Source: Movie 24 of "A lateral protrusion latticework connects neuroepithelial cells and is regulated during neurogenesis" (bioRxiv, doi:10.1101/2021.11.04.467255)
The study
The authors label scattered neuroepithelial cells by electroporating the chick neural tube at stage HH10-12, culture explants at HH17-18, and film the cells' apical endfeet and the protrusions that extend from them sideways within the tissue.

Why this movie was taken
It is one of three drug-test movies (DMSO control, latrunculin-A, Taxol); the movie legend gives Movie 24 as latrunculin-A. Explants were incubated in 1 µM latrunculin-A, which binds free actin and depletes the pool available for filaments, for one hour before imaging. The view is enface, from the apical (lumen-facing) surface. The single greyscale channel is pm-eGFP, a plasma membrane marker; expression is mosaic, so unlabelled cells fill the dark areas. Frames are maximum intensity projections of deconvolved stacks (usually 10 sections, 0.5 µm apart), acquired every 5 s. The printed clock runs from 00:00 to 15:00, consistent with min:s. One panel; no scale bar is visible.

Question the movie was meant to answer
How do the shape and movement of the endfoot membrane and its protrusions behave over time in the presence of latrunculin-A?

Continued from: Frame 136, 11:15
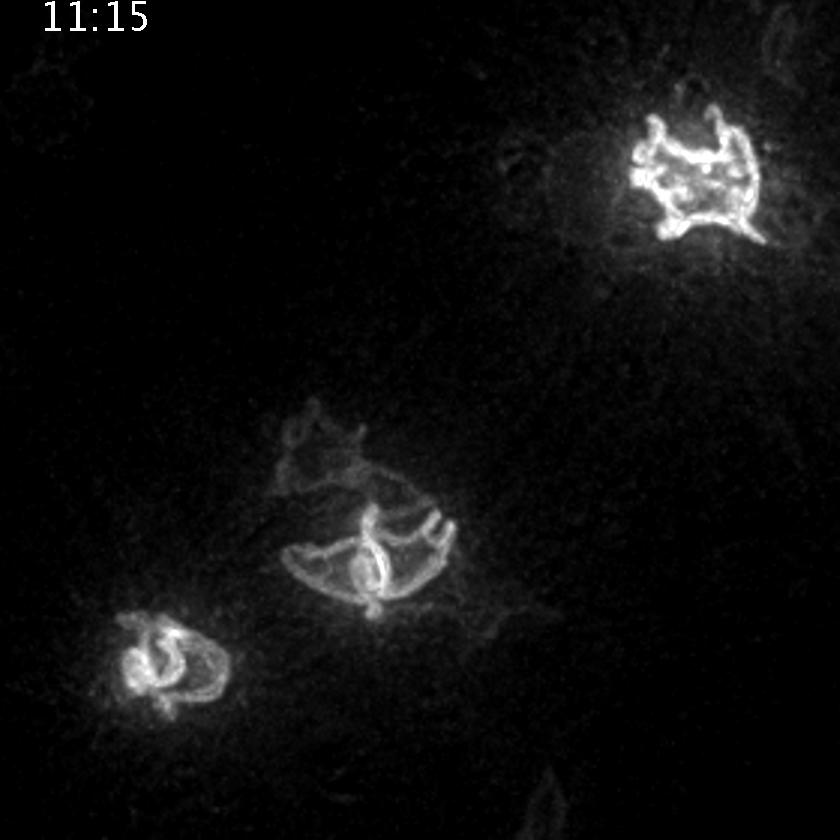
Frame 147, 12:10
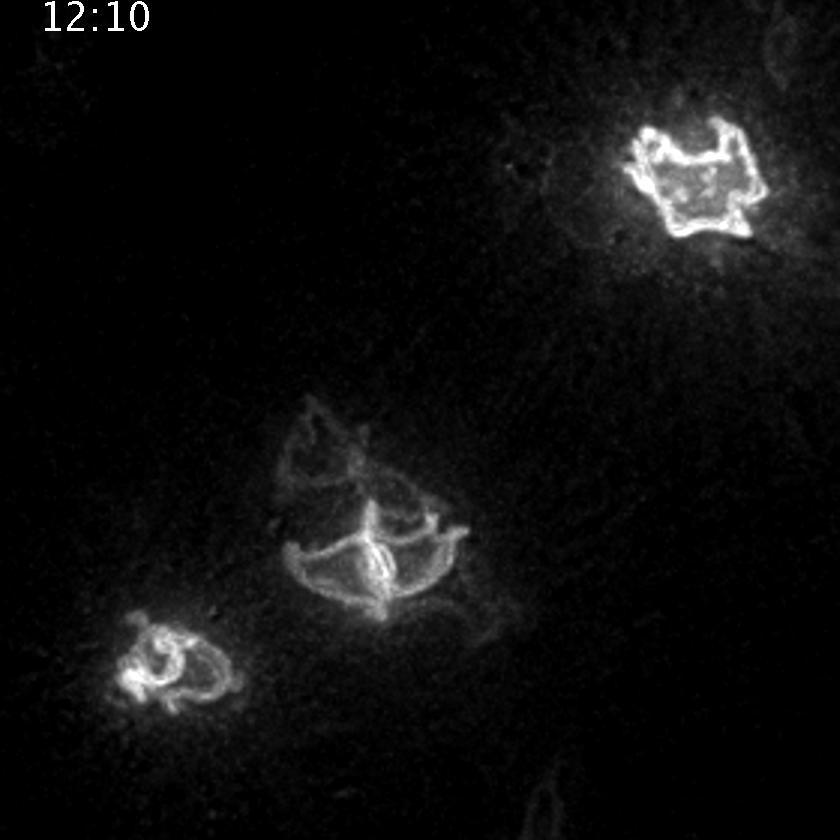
The largest endfoot takes back the spike it had just extended, so outgrowth at this corner is again reversible in latrunculin-A. The lower-right spike shortens from about 11:20, losing most of its length between 11:35 and 11:45, while membrane folds gather just inside the corner. The lower edge then flattens, and by 12:10 the flank above is sharply notched beneath a new lateral point. Slack membrane shifting locally as a neighbour presses in could explain this sequence, though residual contractile actin might pull the spike back. The upper-right process lengthens into a thin finger at 11:30–11:35 as the spike is withdrawing, then shortens by 12:05, so the two corners are not driven together. The upper-left finger shortens into a broad looped corner, and the left flank keeps exchanging knobs for spurs. The interior spots thin out, which slightly favours transient folds over stable internalised membrane.

In the middle endfoot, the outer right prong swings outward after 11:40 as its partner shortens, so neighbouring prongs move independently; the closed loop narrows against the central band.

The lower-left endfoot largely keeps its bulge, adding a small knob at its outer edge by 12:10. The faint outline regains its triangle, its tail and apex held without clear further advance.

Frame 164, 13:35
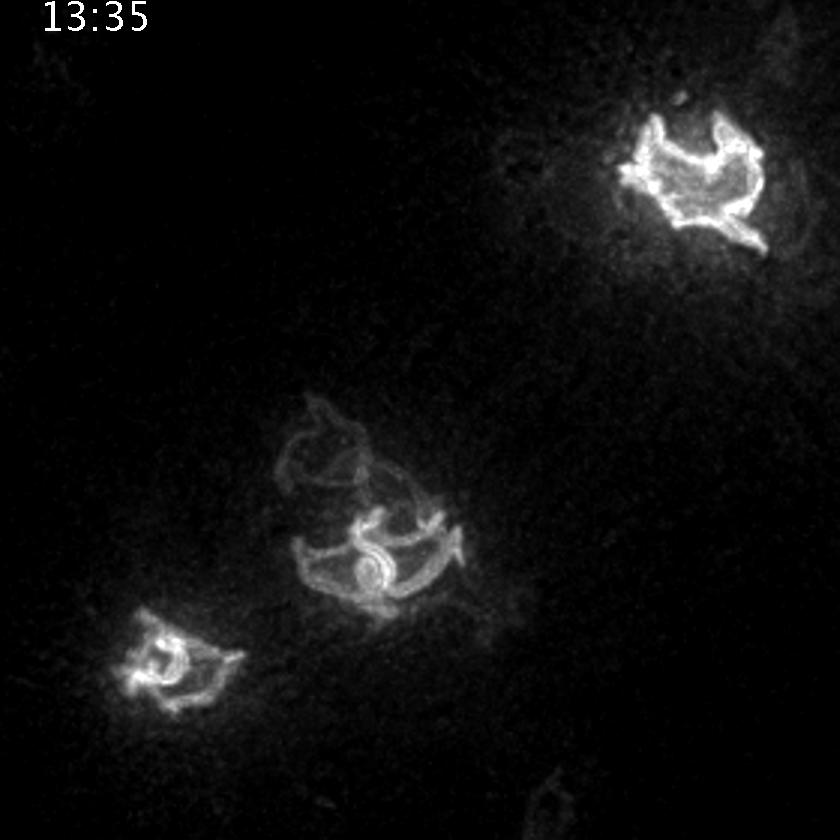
The largest endfoot extends the same lower-right corner again, making this a site of repeated protrusion in latrunculin-A. The blunt spike sharpens by 12:25, becomes a finger by 12:50, and after a pause lengthens to its longest by 13:35, a gain of nearly a fifth of the endfoot's width. Meanwhile the lateral point above it draws out until about 12:40, then rounds into a smooth bulge by 12:50 that persists, so membrane could be redistributing locally as the cortex yields. Drug-resistant or residual actin could still support the straight spike, and the membrane label cannot exclude this. The upper-left looped corner narrows into a finger by about 12:40. Interior spots brighten again before fading by 13:05, so their earlier thinning was not a steady decline.

The lower-left endfoot loses its bulge from about 12:50 and becomes angular, and its upper-right corner grows a thin straight process from about 13:10 that is still extended at 13:35. A rounded, yielding side has thus become a site of fine protrusion within a minute. In the middle endfoot, the central band buckles into an S beside a rounded loop, probably slack membrane refolding. The faint outline rounds below its tip, which stays where it is.

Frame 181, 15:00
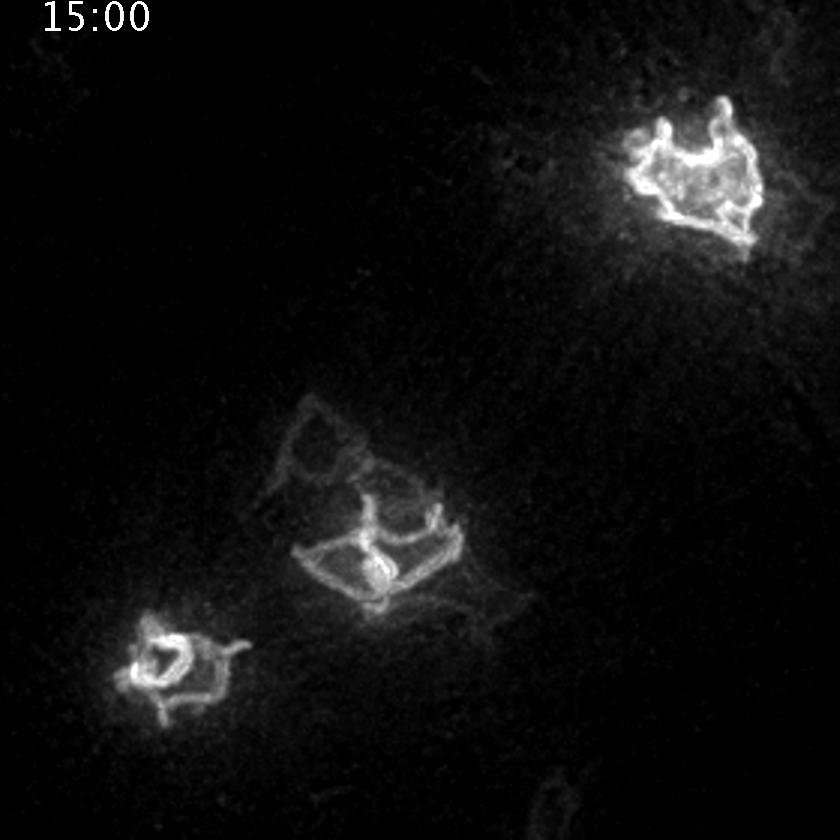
The endfeet are still remodelling at the end of the movie, so an hour in latrunculin-A plus 15 minutes of filming has not frozen them. The largest holds its long lower-right spike until about 13:50, withdraws a little over half of its gain by 14:35, then advances its tip partway again, ending with a small membrane loop inside the corner. Its left flank swells into rounded knobs around 14:05, sharpens to a point by 14:45, then forms a fainter rounded lobe. The upper-right process hooks, then from 14:25 lengthens by about a sixth of the endfoot's width in 35 s as its partner shortens, again showing local control. Weak-cortex blebbing, neighbour pressure and residual actin all remain possible.

In the middle endfoot, the S-shaped band straightens, a compact loop re-forms below, and the central process lengthens as the outer edges pull straight. The lower-left endfoot's ring closes; its thin upper-right process is absorbed into a corner around 14:00, then regrows from about 14:25 and stays extended to the end, without a bulge.

The faint outline regains its triangle and extends its lower tail from about 14:00, longest at 15:00, with its apex still held out. Faint outlines by the middle endfoot's base and the largest's right flank become pointed; I cannot separate modest outgrowth there from depth shifts.

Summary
Neuroepithelial cells reach the lumen through narrow apical endfeet. Adherens junctions and contractile actomyosin normally hold endfeet under tension, while actin polymerisation typically drives lateral protrusions. Latrunculin-A removes actin monomers from the pool that replenishes filaments; in earlier chick explants it lowered apical actin and junctional N-cadherin within 15 minutes and shrank endfeet (PMC5653239).

After an hour in drug, three bright endfeet remain distinct, drifting by no more than about a sixth of the largest's width. Over 15 minutes their membranes remodel without progressive collapse. In the largest, upper processes extend, curl and shorten separately around a lasting concave notch. A lower-right spike extends by 11:15, is gone by 11:45, regrows by 13:35 and is only partly withdrawn at the end. The lower-left endfoot repeatedly swells on one side, then grows a thin process there from 13:10. The middle endfoot's central membrane coils and straightens while its left tip moves in and out. A faint outline beside it extends and withdraws fine processes.

Slack membrane moved by internal pressure and neighbours could explain much of this. Residual actin could contribute, because the membrane marker does not show filaments.

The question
In latrunculin-A, endfeet stay mobile in outline but nearly fixed in position. They exchange rounded swellings, concave edges and short processes over tens of seconds, and most changes reverse. Protrusion is reduced to short processes, not abolished: individual tips gain up to about a fifth of the largest endfoot's width. The faint outline's apical process is clear at 05:15 and from 07:25 to 09:05, and its tail at 06:35, 11:15 and 15:00. Spike extension shows best at 11:15 and 13:35, notch persistence at 00:00, 07:15 and 15:00.

In the companion movie that should be the DMSO control, thin processes about an endfoot wide in length run between labelled cells; I see none from the bright endfeet here. Concave edges, sharp corners and changing outlines occur in that movie too, so they are not drug effects. The movie therefore answers the descriptive question well for the bright endfeet and less well for faint protrusions, which projection blurs. One field per condition, without matched brightness, cannot establish how far actin loss explains the difference; that needs more cells and a check on remaining filaments.

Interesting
The lower-left endfoot swells on the same side at about 00:50, 02:35, 06:10, 06:50 and 11:15. The swelling is fainter than the ring beside it. A locally weak cortex, a recurrently withdrawing neighbour, or a sub-apical sheet-like protrusion that spreads and folds back could cause this. I am confident of the recurrence, but not of the cause. Filming F-actin and myosin with labelled neighbours, then adding an Arp2/3 or myosin inhibitor, would help separate these.

The largest endfoot keeps its notch between two processes that change separately, and its lower-right corner protrudes twice. Lasting junctional anchors beside deformable membrane could explain this, even if the drug lowers N-cadherin. The persistence is clear, the anchoring a guess. N-cadherin or ZO-1 imaging and laser cuts at the corners would test it.

A central band divides the middle endfoot, and a ring, at times open, lies within the lower-left one throughout. Each may be the brighter junction-level outline with fainter sub-apical membrane spreading beyond it, folded apical membrane, or a border between two labelled cells. My confidence in any of these is low. Unprojected z-stacks, multicolour mosaic labelling, and junction and cilium markers would distinguish them.

